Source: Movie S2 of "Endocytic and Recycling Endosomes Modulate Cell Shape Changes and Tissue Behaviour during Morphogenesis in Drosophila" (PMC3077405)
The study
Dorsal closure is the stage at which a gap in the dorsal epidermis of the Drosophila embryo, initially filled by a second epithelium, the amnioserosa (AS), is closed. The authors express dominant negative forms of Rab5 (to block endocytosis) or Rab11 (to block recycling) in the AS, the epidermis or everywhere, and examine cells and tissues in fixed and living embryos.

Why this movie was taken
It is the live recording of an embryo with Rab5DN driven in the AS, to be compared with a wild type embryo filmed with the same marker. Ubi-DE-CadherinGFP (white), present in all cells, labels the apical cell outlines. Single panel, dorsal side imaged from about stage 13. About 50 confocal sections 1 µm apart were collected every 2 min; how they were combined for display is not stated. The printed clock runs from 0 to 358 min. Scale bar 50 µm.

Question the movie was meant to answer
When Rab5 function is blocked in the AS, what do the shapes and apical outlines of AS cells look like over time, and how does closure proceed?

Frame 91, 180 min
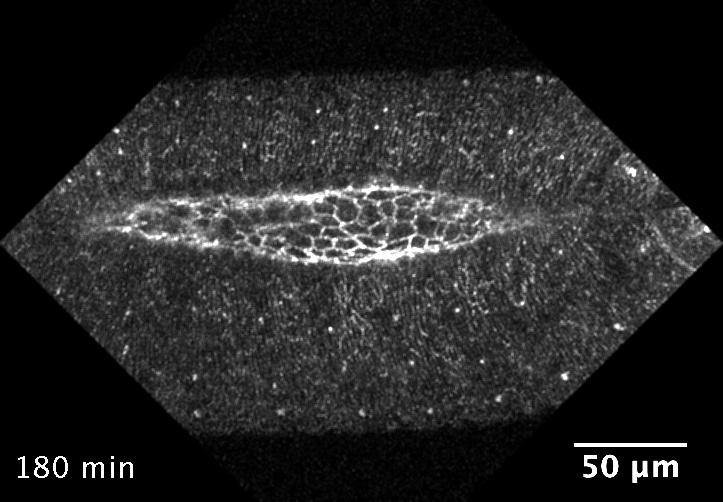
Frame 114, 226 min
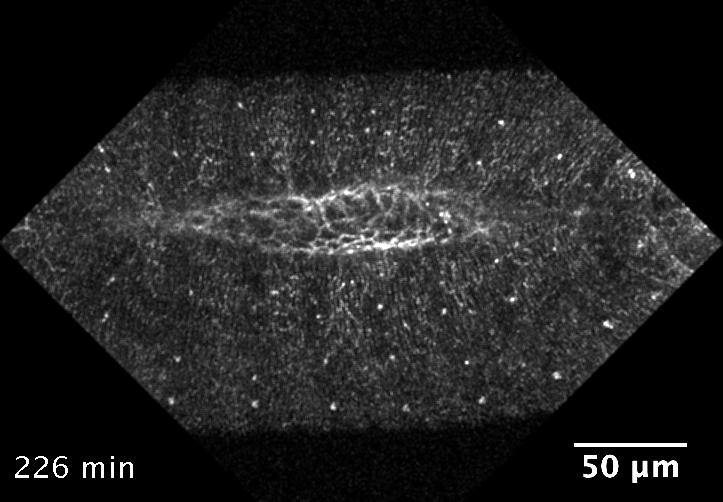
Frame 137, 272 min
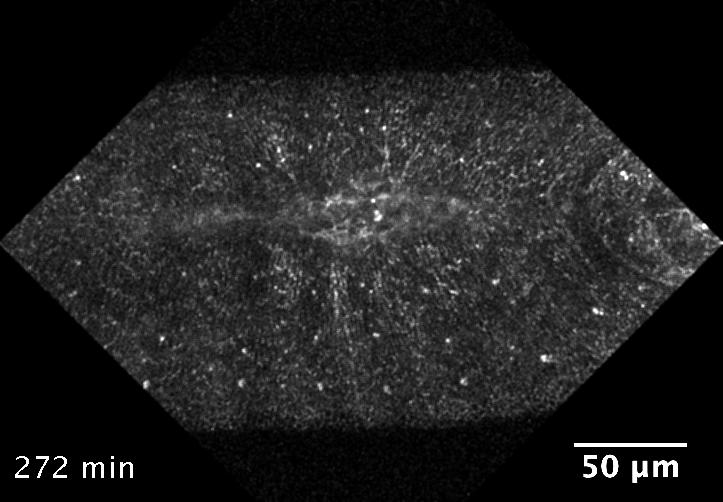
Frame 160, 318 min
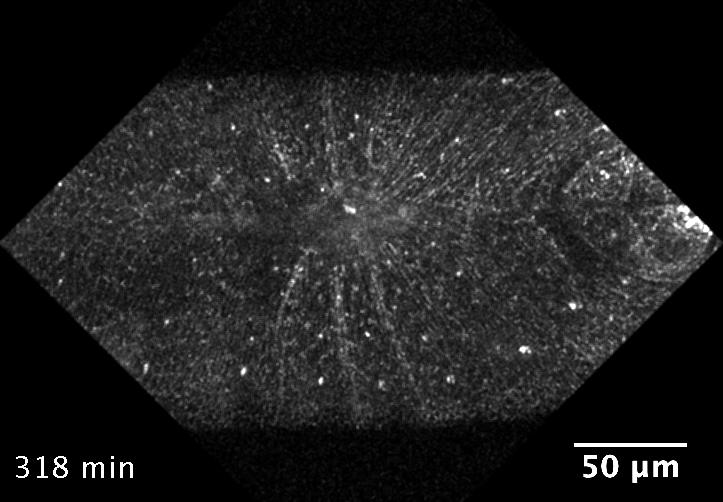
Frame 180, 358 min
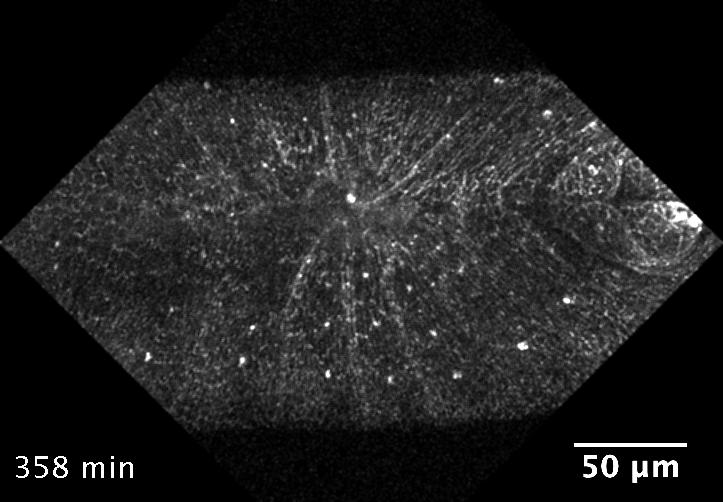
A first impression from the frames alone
The epidermis gathers radially around one closure focus and stays puckered instead of forming a straight seam. Seen: from about 272 min epidermal rows fan toward the last opening. By 286-318 min they radiate from a single focus over many tens of µm, and they still do at 358 min, about 70 min after the AS outlines blur. My notes record a straight midline in the wild-type embryo with this marker and gathered rows in a second Rab5DN embryo. Inference: the AS and epidermal edge shortened unevenly along the axis, so several lengths of leading edge were drawn into one spot. This would be a tissue-level effect of a block confined to the AS. Lasting tension and set cell shapes are both possible causes.

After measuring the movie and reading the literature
Skin gathers into a pucker as it closes
In both of two fly embryos filmed with endocytosis blocked in the tissue that fills the gap in the back, the neighbouring skin was drawn together along the body axis as the gap closed and stayed gathered to the end of filming, which was not seen in the single normal embryo filmed past closure; the cause was not tested.

The cause is untested: this needs recoil after laser cuts, a driver-only control and scoring of many embryos. What follows is two AS>Rab5DN embryos against one wild type filmed past closure.

Seen: in this embryo the last amnioserosa (AS) cells form a short oval at 244 min. From 272 min epidermal rows and segment stripes lean toward it, and from 286 to 358 min they fan from one place. A score of radial against mirror-image alignment rises from 0.06 to 0.22-0.26, while wild type falls to 0.00 after closure; artificial radial texture is detected, parallel texture is not. The fan is lopsided: the gain is mostly in one quadrant, one other quadrant is tilted in wild type too, and before closure wild type scores as high as this embryo. One early frame scores as high as late ones, but at the edge of the scan and not at the focus.

Tracked spots agree. Epidermis near the midline shortened along the body axis by 8%, 9% and 5% in successive windows, and the farther band did not change measurably in the first two. In the third the two bands do not differ, and in the first some spots may lie in the AS. The second embryo shortens by 19% near the midline over a window that spans closure, and gathers along a band. Thus 2 of 2 gather and 1 of 2 has a focus. Wild type closes as a straight seam and lengthens afterwards, but was followed for only about 55 min.

Inferred: slow zipping with continued AS contraction leaves several segments of edge at a small remnant. Measured zipping is about 58% of wild type. Against this, AS>Rab11DN also zips slowly and its movie shows no gathering up to about closure, and a long narrow opening could not be confirmed because my segmentation failed. Edge cells that fail to relax, leaky driver activity, or embryo variation remain possible.

The paper reports slow closure and defective zippering here, puckering for ubiquitous Rab5DN and for the double block, and no lethality for AS>Rab5DN. Its stills stop at 180 min. Figure 5 and S5, which also show this genotype, were not opened; the legend of Figure 5 concerns AS cells.

Bunching after poor zipping is well known. The nearest paper describes a deletion with wiggly AS cells and severe puckering in half the embryos and leaves the AS contribution open. What remains new is small: the same pairing in two embryos with an AS-driven block.

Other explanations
1) Edge cells fail to relax or pair, by a secondary effect or by driver activity outside the AS: 25%. For: scarring is so described; ubiquitous Rab5DN puckers. Against: Rab5DN in epidermal stripes is reported to zip normally and epidermal elongation in AS>Rab5DN to be uncompromised. No driver-only control. 2) Variation between embryos, mounting, or later movements (head involution, posterior lobes): 20%. For: one wild type past closure, followed about 55 min, with opposite AP motion (+0.189±0.034 near, +0.163±0.023 far); main's fan leans toward the lobed end. Against: 2 of 2 gather, centred on the last opening. Whether S3's shortening began before closure was not measured separately. 3) Imaging artefact: 5%. For: wild-type epidermis beside the seam is dim, so weak rows could be missed. Against: the positive control, the dot tracks, and visible rows.

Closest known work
Nearest: PMC7642946 (opened), 2L deficiency screen. It defines scarring after zipping as bunching or pinching at the seam that lasts 30-60 min after closure, and describes Df(2L)55: wiggly AS cells, slow closure, severe puckering in 50% of embryos; it cites the source paper for wiggly AS and leaves open whether the AS contributes. Same: wiggly AS, slow closure, pucker. Left as new: the combination in 2 of 2 embryos with an AS-driven Rab5 block, with a measured AP shortening. PMC9553006 (opened): septate junction mutants with slow late closure, bunching and some puckering; whole-embryo mutants. PMC3077405 (source, opened). PMC7665897, PMC6027880, PMC9148979: search openings only. Ducuing and Vincent 2016 on the cable and scarring is recalled, not found, so not compared.

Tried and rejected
Tilt regression: erratic in every movie, including wild type, replaced by the radial-minus-mirror score. Segmentation: dropped AS cells and included seams; where readable it does not favour an unusually long opening in S3, and main goes from ratio 7.9 (frame 93) to 2.2 (frame 128). An all-round single focus: rejected for a lopsided fan in main and a band in S3. A link between opening length and pucker tightness: not testable with two embryos. Earlier wording that gathering in S3 precedes closure is withdrawn, as its window spans closure.

